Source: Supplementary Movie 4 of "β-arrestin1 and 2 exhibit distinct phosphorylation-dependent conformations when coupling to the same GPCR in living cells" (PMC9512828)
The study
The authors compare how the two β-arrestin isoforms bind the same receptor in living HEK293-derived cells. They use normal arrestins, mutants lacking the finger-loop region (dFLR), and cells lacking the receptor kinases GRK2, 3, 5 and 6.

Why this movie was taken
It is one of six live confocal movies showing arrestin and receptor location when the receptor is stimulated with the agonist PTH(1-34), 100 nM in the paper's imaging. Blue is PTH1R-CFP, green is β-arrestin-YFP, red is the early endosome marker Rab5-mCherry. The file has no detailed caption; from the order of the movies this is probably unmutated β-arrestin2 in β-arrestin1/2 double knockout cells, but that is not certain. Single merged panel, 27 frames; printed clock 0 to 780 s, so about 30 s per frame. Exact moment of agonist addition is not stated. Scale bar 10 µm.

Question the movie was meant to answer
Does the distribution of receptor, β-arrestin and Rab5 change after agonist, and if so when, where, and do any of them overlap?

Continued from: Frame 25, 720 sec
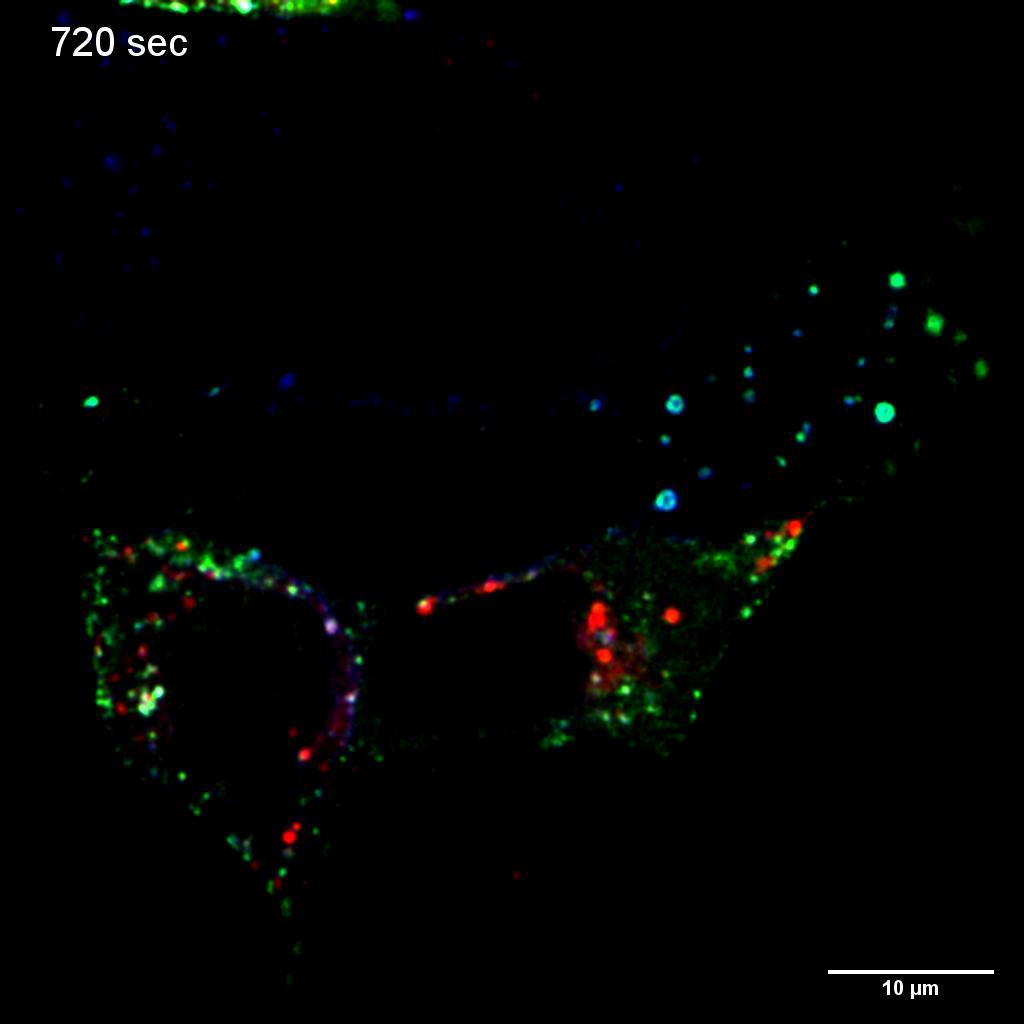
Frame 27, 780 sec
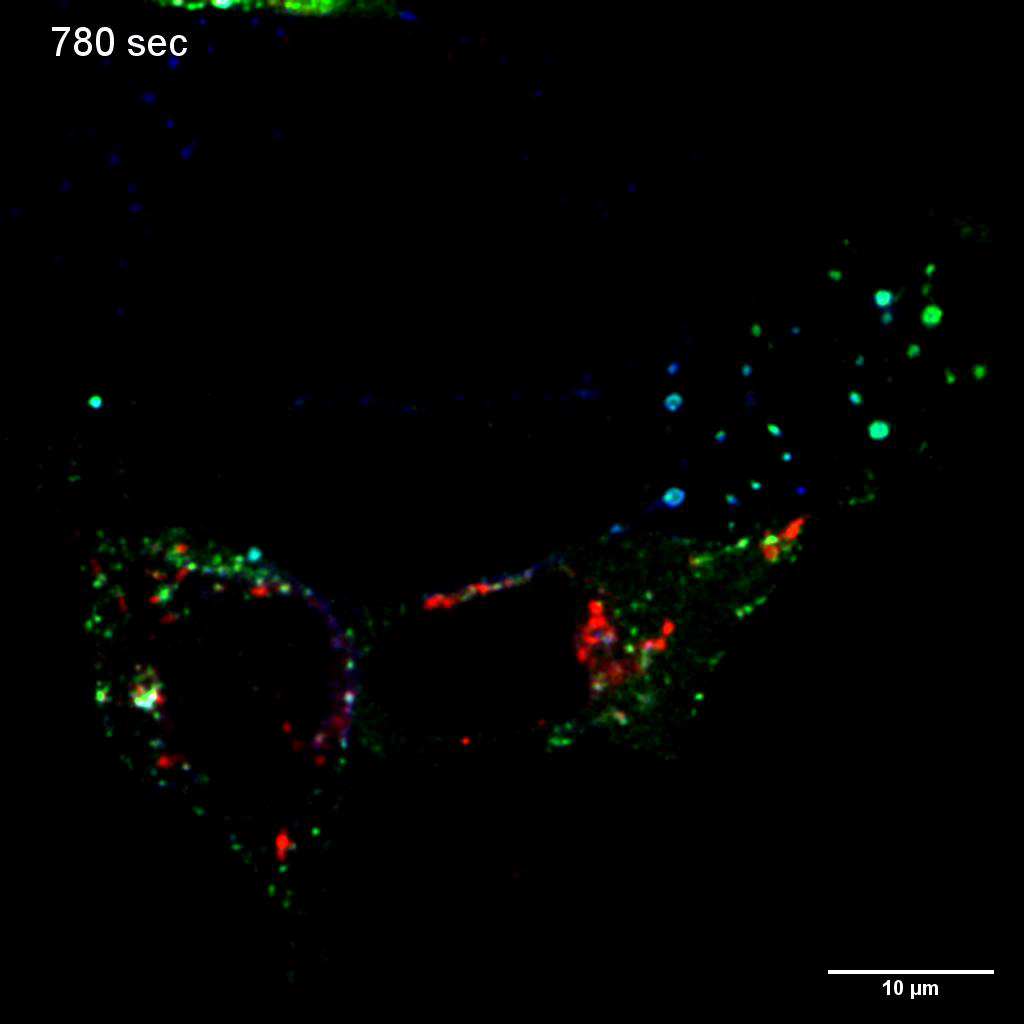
The cells still hold PTH1R and β-arrestin together inside, with no visible return of arrestin to the cytosol by 780 s, although YFP is now so dim that a small return would be missed. In the lower left cell, receptor-arrestin bodies beside the nucleus draw into a compact cluster with Rab5 mixed in and at its edge, while outer-edge puncta become sparser, as expected if cargo keeps moving inward into early endosomes. The long-lived triple-labelled spot near its upper junction fades and is gone by 780 s, by leaving focus or moving away, while the triple-labelled focus on the deep junction stays. The lower right cell's tip also shows arrestin overlapping Rab5, and an isolated Rab5 endosome grows a tail by 750 s, then becomes a short chain beside a receptor-arrestin focus. This could be tubulation or docking, though movement during imaging can also stretch an endosome.

The upper cell's two ringed endosomes persist. They are near balance between receptor and arrestin at 750 s and receptor-rich at 780 s. A thin, receptor-only strand meets the lower ring at 750-780 s, possibly a recycling tubule or just adjacent plasma membrane. Outer-lobe bodies still carry abundant arrestin, so there is no general release. Some Rab5 endosomes in the lower left cell and about half or more in the lower right remain arrestin-poor, so delivery is selective or incomplete.

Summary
Active PTH1R, once phosphorylated, draws β-arrestin from the cytosol, and arrestin in turn promotes clathrin uptake. Neither phosphorylation nor clathrin is visible here. At 0 s receptor outlines the cells, arrestin is soluble and Rab5 marks scattered endosomes. Arrestin puncta appear at cell edges by 30 s and are numerous by 60 s, and the upper cell spreads by 2-3 µm with ruffles. The cell with least arrestin empties its cytosol by 90-120 s, while its neighbours dim more slowly, as expected if arrestin supply limits recruitment. Its outer-lobe puncta hold steady until about 210 s, then fall by almost half by 360 s as fewer, larger internal bodies carry receptor and arrestin and the receptor outline fades, best explained by endocytosis and probable fusion. From 420 s some bodies, about 1.2-1.5 µm across, show lumens ringed by both proteins. In the neighbours, puncta move inward more slowly and meet Rab5 from about 240-360 s, later gathering beside the lower left nucleus. Arrestin does not visibly return to the cytosol, but bleaching could hide a small return.

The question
The movie answers this largely for timing and place. Arrestin moves to the receptor-bearing membrane by 30-60 s, and receptor and arrestin share internal bodies from 210-240 s through 780 s, so surface recruitment precedes obvious uptake. Overlap with Rab5 is later and selective. In the lower left cell it is at chance at 0 s, above chance by 240 s, and reaches about two-thirds of Rab5 endosomes by 300-360 s, against a quarter to a third expected by chance. In the lower right cell it rises later, to about half. This agrees with separate work finding PTH1R together with β-arrestin2 and Rab5 after 15 min of 100 nM PTH(1-34) (PMC8795447). The cell with the clearest internal bodies has too little Rab5-mCherry to identify them. One focal plane and moving vesicles limit colocalisation. Bleaching also matters: in other movies of the set, arrestin that mostly stays cytosolic still loses about half its signal by 780 s. A movie of the same length in which arrestin forms almost no puncta (Supplementary Movie 3) shows that imaging alone does not cause them, but there is no vehicle control and a single movie cannot compare isoforms.

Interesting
1. Endosomes within one cell appear to differ in composition. At 780 s the ringed bodies carry clearly more receptor relative to arrestin than the outer-lobe bodies. Part of this is focus: one ring shifts toward arrestin when it blurs at 570-600 s, and a lobe body gains receptor signal when it sharpens at 660 s. Staggered arrestin release, separate endosome populations, bleaching and CFP-YFP FRET remain possible. Volume imaging of single endosomes, with acceptor bleaching and Rab7 or Rab11 markers, would test it.

2. The deep junction between the lower cells stays arrestin-poor until foci appear at 660-720 s. The brightest carries Rab5 and receptor, so it is probably an early endosome beside the junction, and true recruitment to this membrane is uncertain. I am fairly confident that arrestin is scarce there early, not why: agonist may enter slowly, or junctional membrane may have few endocytic sites. Fluorescent PTH with labelled clathrin would separate these.

3. An adjacent region without visible arrestin-YFP, probably another cell, has irregular receptor patches at 0 s that become rounder puncta by 120-180 s. This may be uptake without arrestin, which the related receptor VIPR1 can do in β-arrestin knockout cells (PMC10907292). Confidence is low, since focus drift or arrestin below detection could mimic it. Surface-receptor labelling in confirmed arrestin-null cells, with and without agonist, would test it.

